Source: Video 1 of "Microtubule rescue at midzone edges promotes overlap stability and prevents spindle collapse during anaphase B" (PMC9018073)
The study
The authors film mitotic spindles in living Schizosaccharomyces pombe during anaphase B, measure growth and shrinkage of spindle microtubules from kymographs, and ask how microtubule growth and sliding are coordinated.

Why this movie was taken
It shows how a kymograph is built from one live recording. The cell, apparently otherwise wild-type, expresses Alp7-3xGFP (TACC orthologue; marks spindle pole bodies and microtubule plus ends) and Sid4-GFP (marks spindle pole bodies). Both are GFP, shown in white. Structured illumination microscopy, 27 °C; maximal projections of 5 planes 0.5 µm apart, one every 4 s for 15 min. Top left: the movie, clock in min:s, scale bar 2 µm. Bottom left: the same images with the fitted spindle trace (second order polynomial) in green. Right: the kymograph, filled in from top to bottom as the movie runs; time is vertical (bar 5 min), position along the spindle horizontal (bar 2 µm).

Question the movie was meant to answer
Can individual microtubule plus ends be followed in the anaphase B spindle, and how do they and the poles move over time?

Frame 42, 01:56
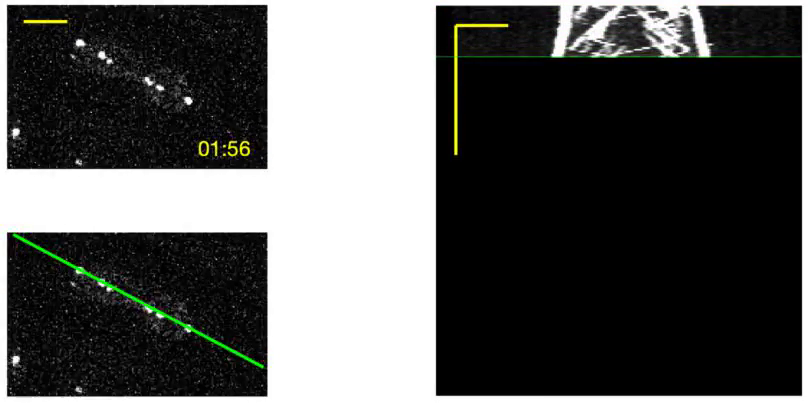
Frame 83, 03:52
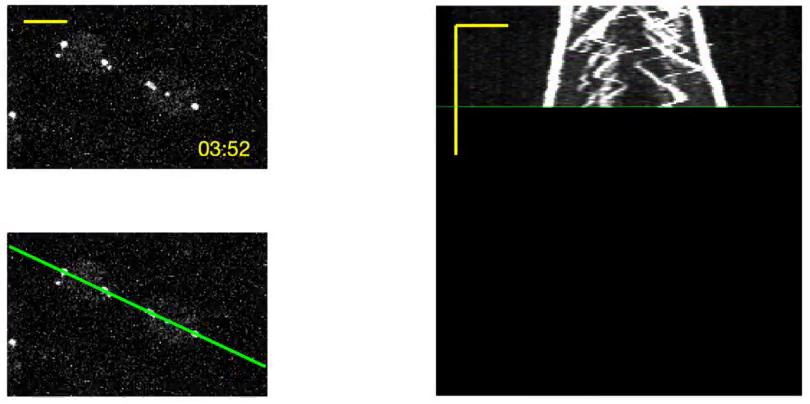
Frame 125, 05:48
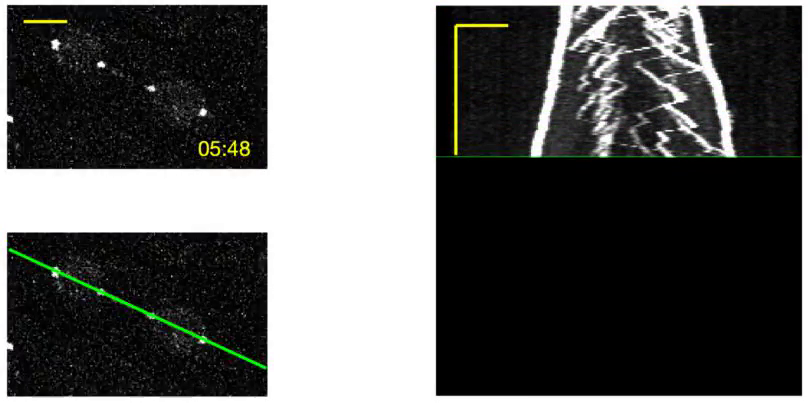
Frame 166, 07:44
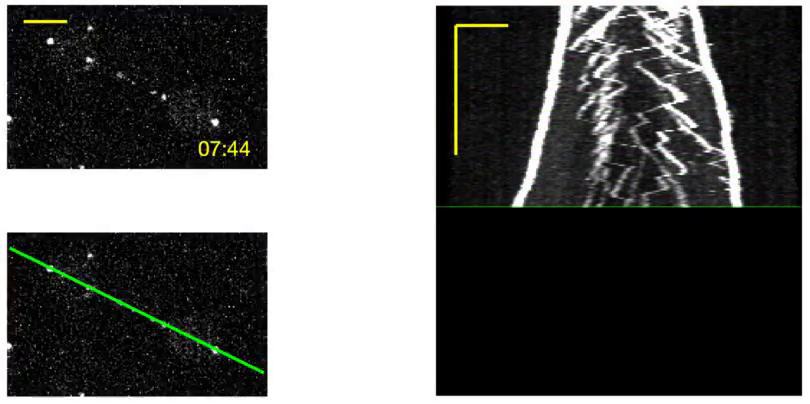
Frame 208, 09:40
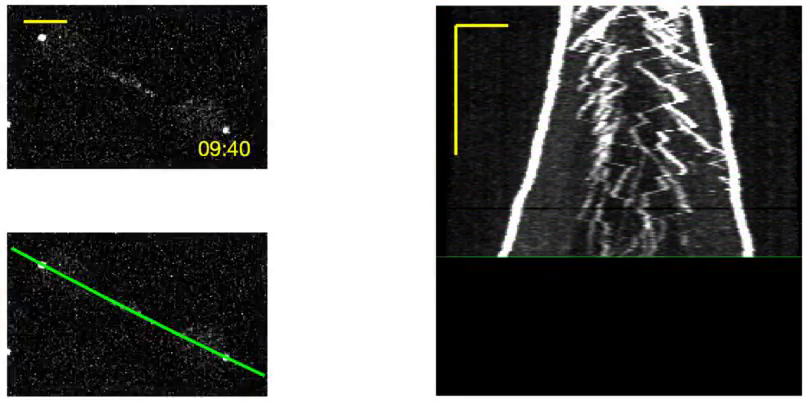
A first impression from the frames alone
Shrinkage stops within a limited zone beside the spindle centre. Fast retreats, near 02:00-02:12, 03:55-04:15, 06:10, 06:30 and 08:00-08:20, end between the centre and about 1.2 µm from it, and slow poleward movement then resumes. Established knowledge: CLASP promotes rescue and is recruited by Ase1 to the overlap. Inference: if each end belongs to the farther pole, an end shrinking from beyond the overlap is rescued on entering it or soon after, which would protect the overlap whatever the length reached before catastrophe. Whether rescue favours the edge or the whole overlap cannot be told without an overlap marker.

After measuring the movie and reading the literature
Shrinking spindle fibres mostly stop near the centre
In one dividing yeast cell, 17 of 19 followed shortenings of spindle fibres stopped within about 1.4 µm of the spindle's middle without clearly crossing it, which is the main result the source paper itself reports in many cells.

What this movie cannot test comes first: it has no overlap marker, no label for which pole an end belongs to and no mutant. It can show only where shrinkage stops, in one cell.

During anaphase B the half-spindles slide apart, so their overlap lasts only if plus ends keep regrowing. The first reader saw fast retreats stop beside the spindle centre and turn into slow growth. I recentred the kymograph on the pole midpoint and digitised 19 retreats. Seventeen ended between -0.03 and 1.4 µm beyond the centre and 15 within 0 to 1.2 µm; two ran through it, a bright one at 01:36 and a faint one at 05:20. The reader's events are there, except that 06:30 involves crossing tracks, one ending at 1.4 µm.

The clustering is moderate. Without the crossings, the 13 clearest stops scatter by 0.46 µm, less than constant rescue per length shrunk predicts (p = 0.005) or than shuffled shrink lengths give (p = 0.016). With both crossings added to the 17, p is 0.005 and 0.040, and if the faint one ran on to -0.95 µm, 0.023 and 0.145. Only 6 of 17 tracks stand out from background in both the published kymograph and my rebuilt one, though those six still cluster (p = 0.009 and 0.015). Two tracks I had called clear had no contrast. Rescue position also still follows catastrophe position.

The reading, rescue on or soon after entering the overlap, rests on the paper. Midzone edges lie at 1.23 ± 0.25 µm, 93% of rescues are at positive positions, and in ase1Δ the distribution is lost and spindles collapse early. GFP-Mal3 gives the same clustering. CLASP as direct agent is less secure: a 60% reduction of Cls1 did not move rescues and full loss destroys the spindle. The reader rightly said that edge and whole-overlap rescue cannot be told apart; the authors' simulation gives similar positions for both.

So the pattern is real for most retreats in this cell and the explanation is well supported elsewhere, but it is the title result of the source paper (PMC9018073), whose Figure 1C is this kymograph. Nothing new remains except an untested hint of two stopping positions, near 1.1 and 0 µm. Interest is low.

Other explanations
1. Constant rescue per length along the whole microtubule, with catastrophes starting from a similar place. For: rescue follows catastrophe position (Spearman 0.71); shuffling test p = 0.145 with both crossings in the longest form. Against: exponential null p = 0.003-0.035 and the ase1Δ result in the paper. About 6%.
2. Tracking or display artefact (clipped display, crossings, merging). For: only 6 of 17 tracks stand out in both kymographs. Against: those 6 still cluster (p = 0.009 and 0.015). About 4%.
3. Two stopping positions, near 1.1 and near 0 µm (10 and 6 of 17 ends, 1 between): edge and interior, differing overlap lengths, or chance. Unproven; a refinement of the main explanation.

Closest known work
PMC9018073 (opened), the source itself: same recording, observation and proposed mechanism, plus Cls1-marked midzone edges, ase1Δ and a model. Left as new: nothing, beyond a list of single events in one cell.
PMC12871194 (opened by passage): nuclear-envelope force changes midzone protein binding and spindle dynamics in S. pombe; the passages read do not map rescue positions, and it cites the source.
Bratman and Chang 2007 (not opened, not found; known as cited in the source): Ase1 recruits Cls1, which is required for rescue.
PMC6826280 (not opened; abstract opening): CLASP bundles metaphase spindle microtubules; a different stage and function.

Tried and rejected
A strict limit at the centre: rejected, 2 of 19 retreats cross. A strict 1.2 µm limit: rejected, 15 of 19 within it. Contrast as proof for every track: rejected, 6 of 17 pass in both kymographs. Separating edge from whole-overlap rescue: impossible without a marker, and positions alone do not decide it in the paper's model. Attributing the zone directly to Cls1 dose: the cls1 data do not show it.

